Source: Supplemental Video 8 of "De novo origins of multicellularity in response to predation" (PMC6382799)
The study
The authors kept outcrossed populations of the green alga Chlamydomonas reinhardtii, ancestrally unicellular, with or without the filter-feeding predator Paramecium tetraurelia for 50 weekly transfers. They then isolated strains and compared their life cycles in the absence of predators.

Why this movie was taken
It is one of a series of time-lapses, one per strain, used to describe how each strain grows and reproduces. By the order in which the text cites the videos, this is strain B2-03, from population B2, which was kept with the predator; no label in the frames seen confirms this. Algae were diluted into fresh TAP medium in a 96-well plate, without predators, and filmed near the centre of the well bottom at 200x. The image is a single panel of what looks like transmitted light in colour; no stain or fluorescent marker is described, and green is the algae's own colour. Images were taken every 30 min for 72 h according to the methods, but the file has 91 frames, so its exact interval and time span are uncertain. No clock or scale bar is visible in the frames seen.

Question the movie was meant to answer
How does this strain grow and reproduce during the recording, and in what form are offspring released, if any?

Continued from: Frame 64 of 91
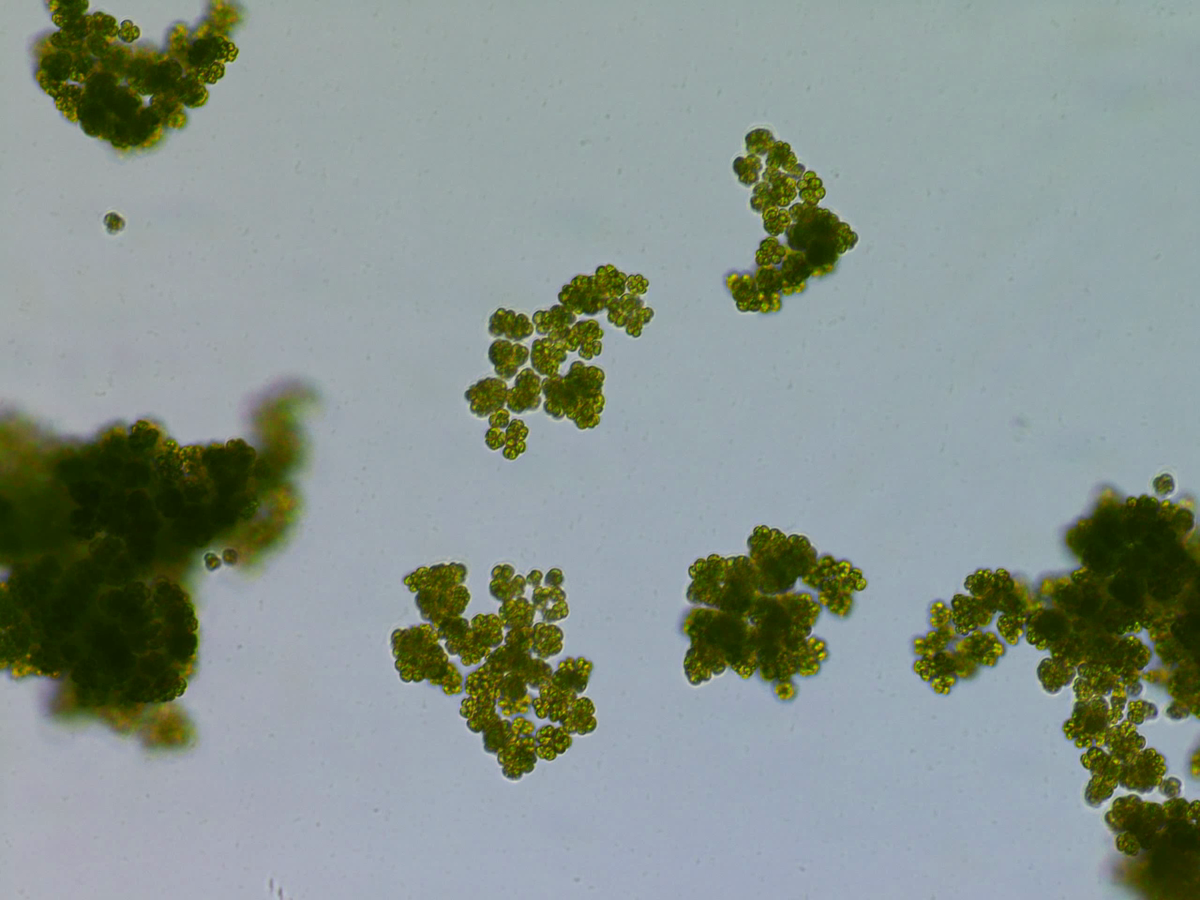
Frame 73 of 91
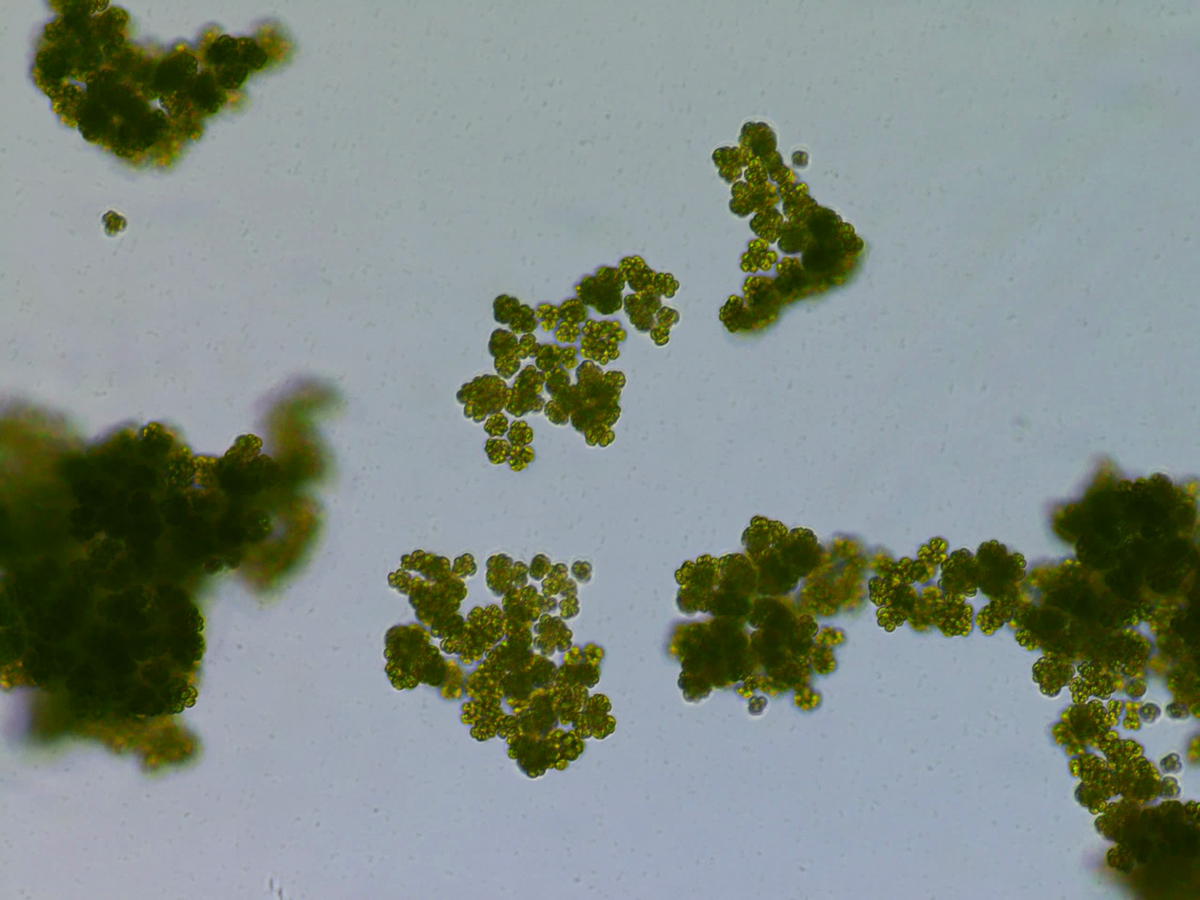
The strain is now mostly regrowing as attached packets, but a single cell also starts a new group in full view. A smooth round cell appears off the upper arm of the three-lobed group, from an unseen source, rests there for about three frames, then cleaves and by the end is turning into a four-celled block. Its outline grows only slightly meanwhile, so it arrived large enough to divide, and its daughters neither hatch nor swim off. That is the clearest case so far of a single-celled propagule founding a packet by division alone.

In the middle group, packets swell, and some open into flat rosettes of distinct cells beside their sisters, as if daughters push apart inside a yielding wall or matrix. Small few-celled units come loose beside the lower-left group and the compact group's lower rim and stay close by. The free packet below the upper-left cluster, lobed from the start, widens by about a sixth without moving.

The compact group's side arm spreads and blurs, probably by rising out of focus, while the opposite cluster's arm extends until the two nearly meet. Separate groups can therefore come together through growth, so late contact need not mean common descent. Whether they adhere is unclear.

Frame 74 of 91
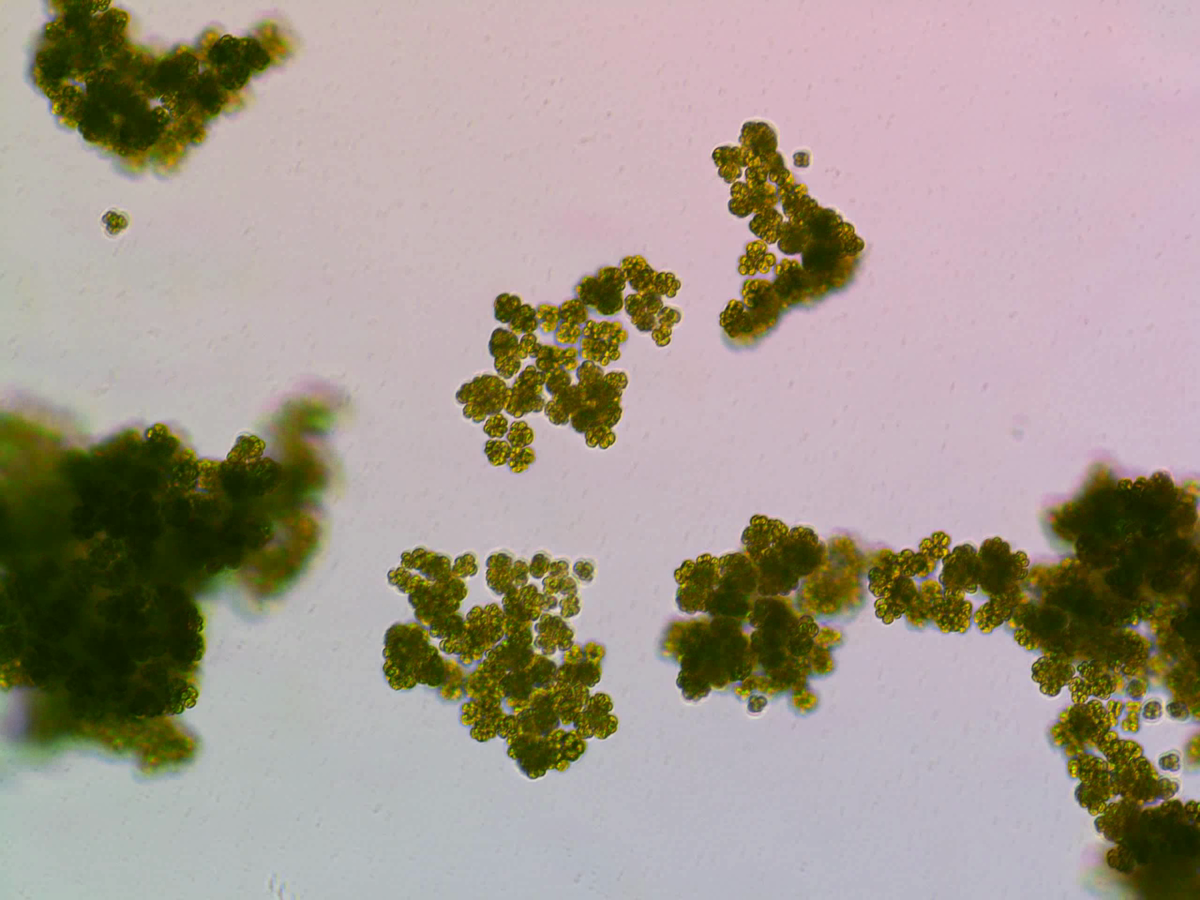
The groups do not visibly change over this single interval, apart from one small new packet completing its divisions. Packets in the middle and lower-left groups keep their cell arrangement and their neighbours, and I can identify no opening or release. The algae look browner, but the empty medium shifts tint as well, so this is lighting or camera balance rather than chlorophyll loss or stress.

The body beside the upper arm of the three-lobed group, a single round cell a few frames ago, now reads as a neat block of about four cells at almost the same overall size. Two rapid rounds of division with little growth are just what multiple fission predicts. The daughters have not yet separated, but in the wild type they also stay together until the mother wall is digested, so one frame cannot show that they are retained for good. The compact group and the neighbouring arm remain side by side, and whether they adhere is still unclear.

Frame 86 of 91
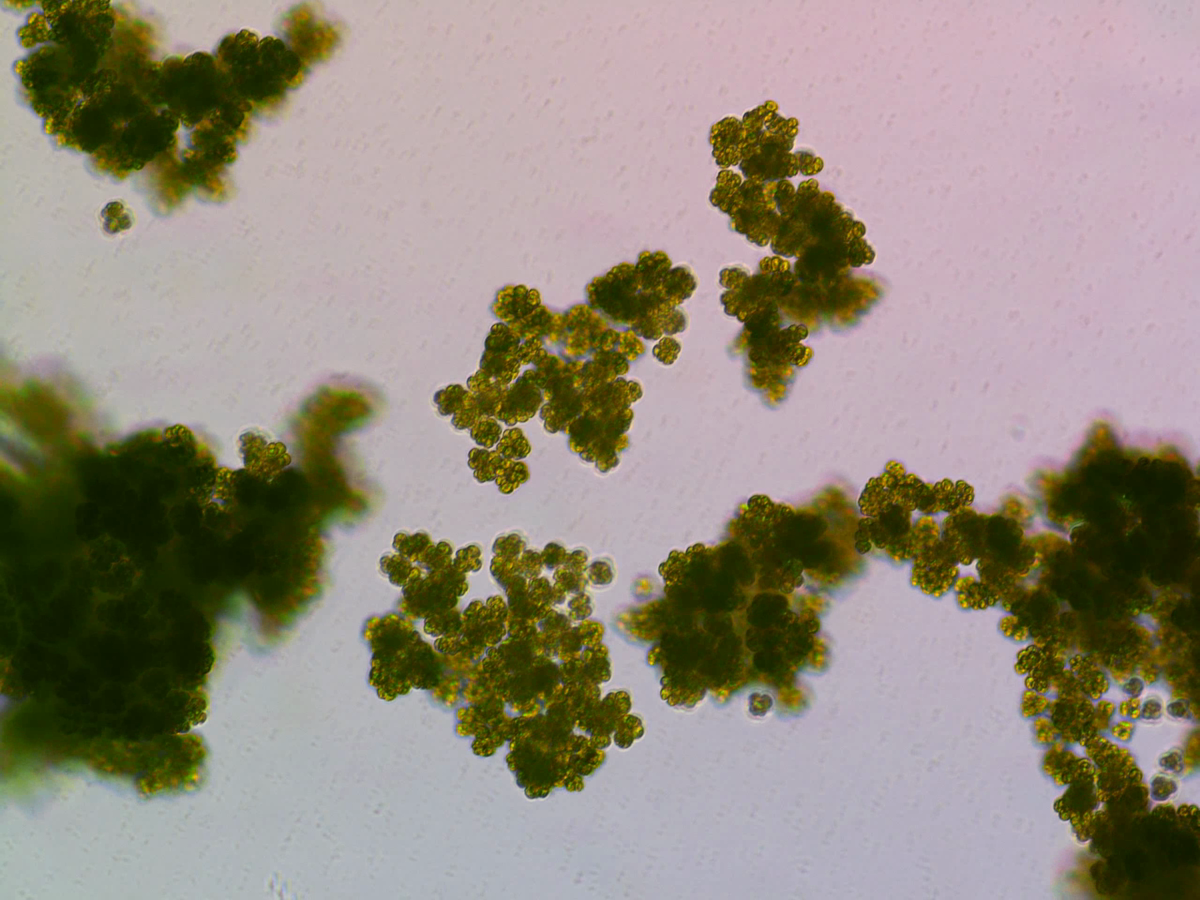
The strain is still growing and breaking open by packets, and the three-lobed group now opens its last dense part. Its lower arm first lengthens slowly, then opens abruptly partway through the interval, between two frames: a mass of packets swings outward and others spread around it, while the join to the upper part holds. This repeats the earlier pattern of slow swelling followed by sudden yielding, probably when growing cells rupture a shared wall or matrix that encloses several packets.

The four-celled packet founded by a single cell beside the upper arm stays whole and enlarges for several frames, so its daughters are retained beyond division. In the same step as the arm's opening, another small packet comes to lie against it, and the upper arm then grows over both. The free packet below the upper-left cluster swells, then abruptly parts into three rounded lobes that stay together, repeating in miniature how the larger groups become lobed. The unit below the compact group also enlarges, and more few-celled units lie among the packets at the opposite cluster's lower side. None visibly swims away.

The compact group and the neighbouring arm remain in apparent contact as both shift and expand, which is compatible with adhesion but also with simple crowding or overlap in depth.

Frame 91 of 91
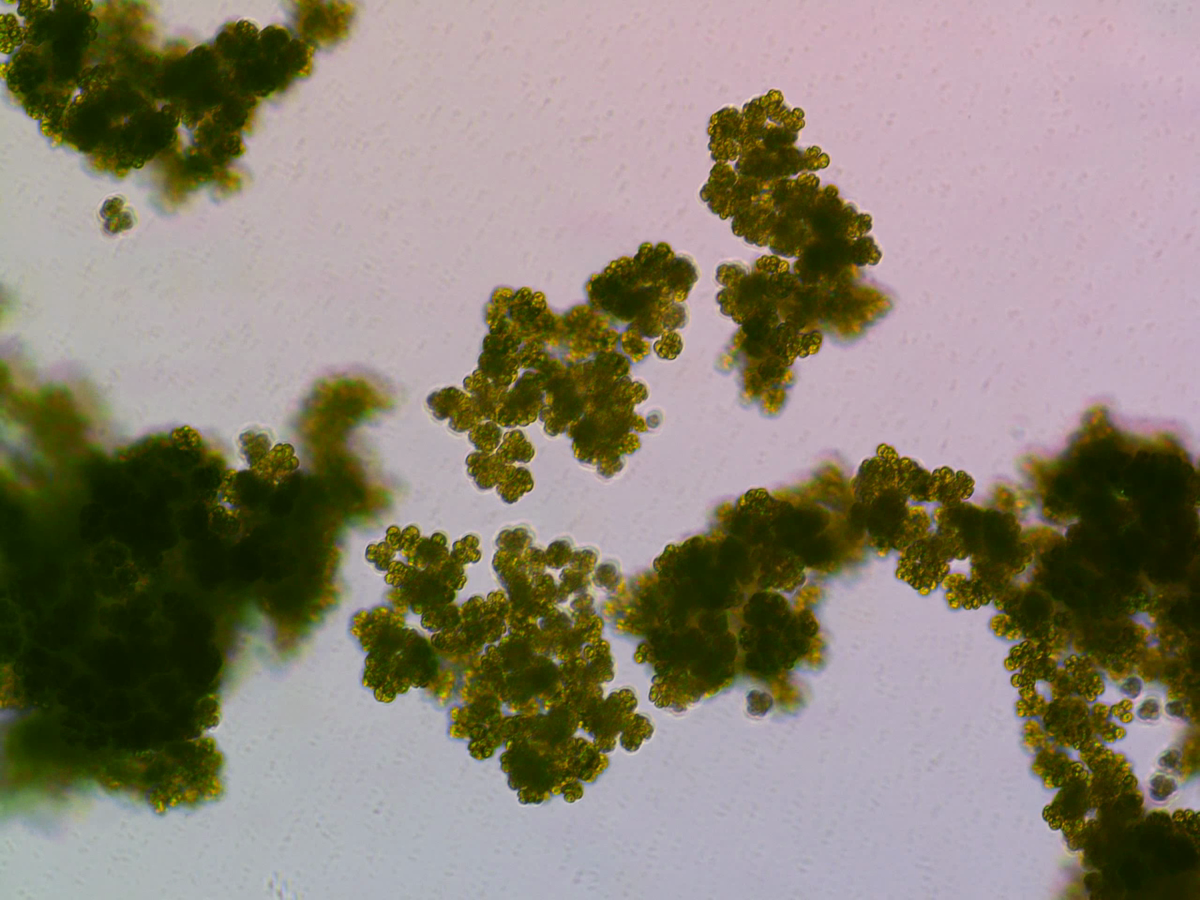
The groups keep expanding slowly to the end, with no further abrupt opening. The lower-left and compact groups widen until their facing edges nearly or actually touch, so with the neighbouring arm they now form an almost continuous chain. As these groups started apart, the chain mixes separately grown families, though binding between them is not shown.

A small oval body about one cell wide appears abruptly beside the middle group's lower edge early in the interval, then stays there. It looks much like the single cell that earlier settled by the three-lobed group and divided, so it is probably another single-celled propagule. It has neither visibly grown nor divided by the end, so a dead cell cannot be excluded. The free packet below the upper-left cluster also stays put, its three lobes distinct.

Overall, this strain grows by division with daughters retained. It opens mainly into packets that regrow nearby, and also sheds some single cells, several of which divided into new packets. Persistence without predators suggests a heritable habit, but this movie cannot show that predation selected it.

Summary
This strain grows as multicellular packets that hold position while their cells enlarge, divide and keep their daughters attached, probably through retained mother wall or matrix. Seven packets and clusters are present at frame 1. By frame 28 (about 13.5 h if frames are 30 min apart, later if the file spans 72 h), the free packets' outlines cover about 3.6 to 4 times the area, without visible recruitment of other cells. Packets, and even cells within one packet, divide out of step. The smallest, from about three cells, keeps a three-part outline. Lobes then bulge apart as growth probably strains weaker joints between cell families.

Between frames 43 and 46 (about 21–22.5 h on the same assumption), the lower-left group opens abruptly into small packets; the middle group loosens in steps from frame 41. The three-lobed group starts at 51–53, opens its upper arm by 62 and its lower arm between 79 and 80. From frame 47, single cells also appear beside the groups, and several divide into new packets. By frame 91 (about 45 h), neighbouring groups form an almost continuous chain, while the largest cluster remains together.

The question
The movie answers growth clearly and release fairly well. Frames 7–17 show plump cells giving way to more numerous, smaller ones that stay together, so division without separation builds the groups. Frames 41–53, 62 and 79–80 show groups opening into few- to several-celled packets, the main offspring form, although many remain beside the parent and may be tethered. One packet of about four cells did detach from the upper-left cluster (frames 63–64), then grew alone.

Single cells are a second, less frequent form. One leaves the largest cluster's rim at frame 51 and has divided by 55–56; one at the lower-left group divides between 61 and 63; one beside the three-lobed group is a smooth cell at 67–69 and about four cells by 74. The first is seen emerging; the parents of the others are not. Lone oval cells seen only in frames 47 and 50 may be swimmers, but 30 min or more between frames cannot show swimming. In another movie of this series (Supplemental Video 1), where nearly all algae are single cells, about half the small bodies change place from one frame to the next; here most stay put.

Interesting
Abrupt opening frees packets that themselves stay tight. This could mean nested enclosures, an outer wall or matrix yielding before inner ones. I am fairly sure of the pattern, unsure of its cause. Wall staining with faster imaging, and added hatching enzyme (gametolysin or vegetative lytic enzyme), would test it.

The settled single cells divide within a few frames and with little growth (frames 51–56, 61–63, 67–74). Newly hatched daughters would be expected to grow first, so these may be mature mother cells that slipped out of a group, whereas the brief oval visitors may be true swimming offspring. Other multicellular isolates from this evolution experiment release motile single cells that go on to form colonies (PMC5790280). Confidence is moderate. Filming every minute, with flagella visible, would separate the two routes. The same cells argue against reading pale, isolated units as dying: one divided while looking pale, and another pale unit grew (frames 56–64), so their paleness is probably a matter of focus and thickness.

Groups that began apart come into contact late (frames 73–91). If they adhere, clusters could become mixtures of separate lineages despite clonal growth. Contact is fairly clear for the compact group and the neighbouring arm, adhesion unknown. Co-culturing differently tagged strains, then applying gentle flow, would show whether mixed clusters hold.

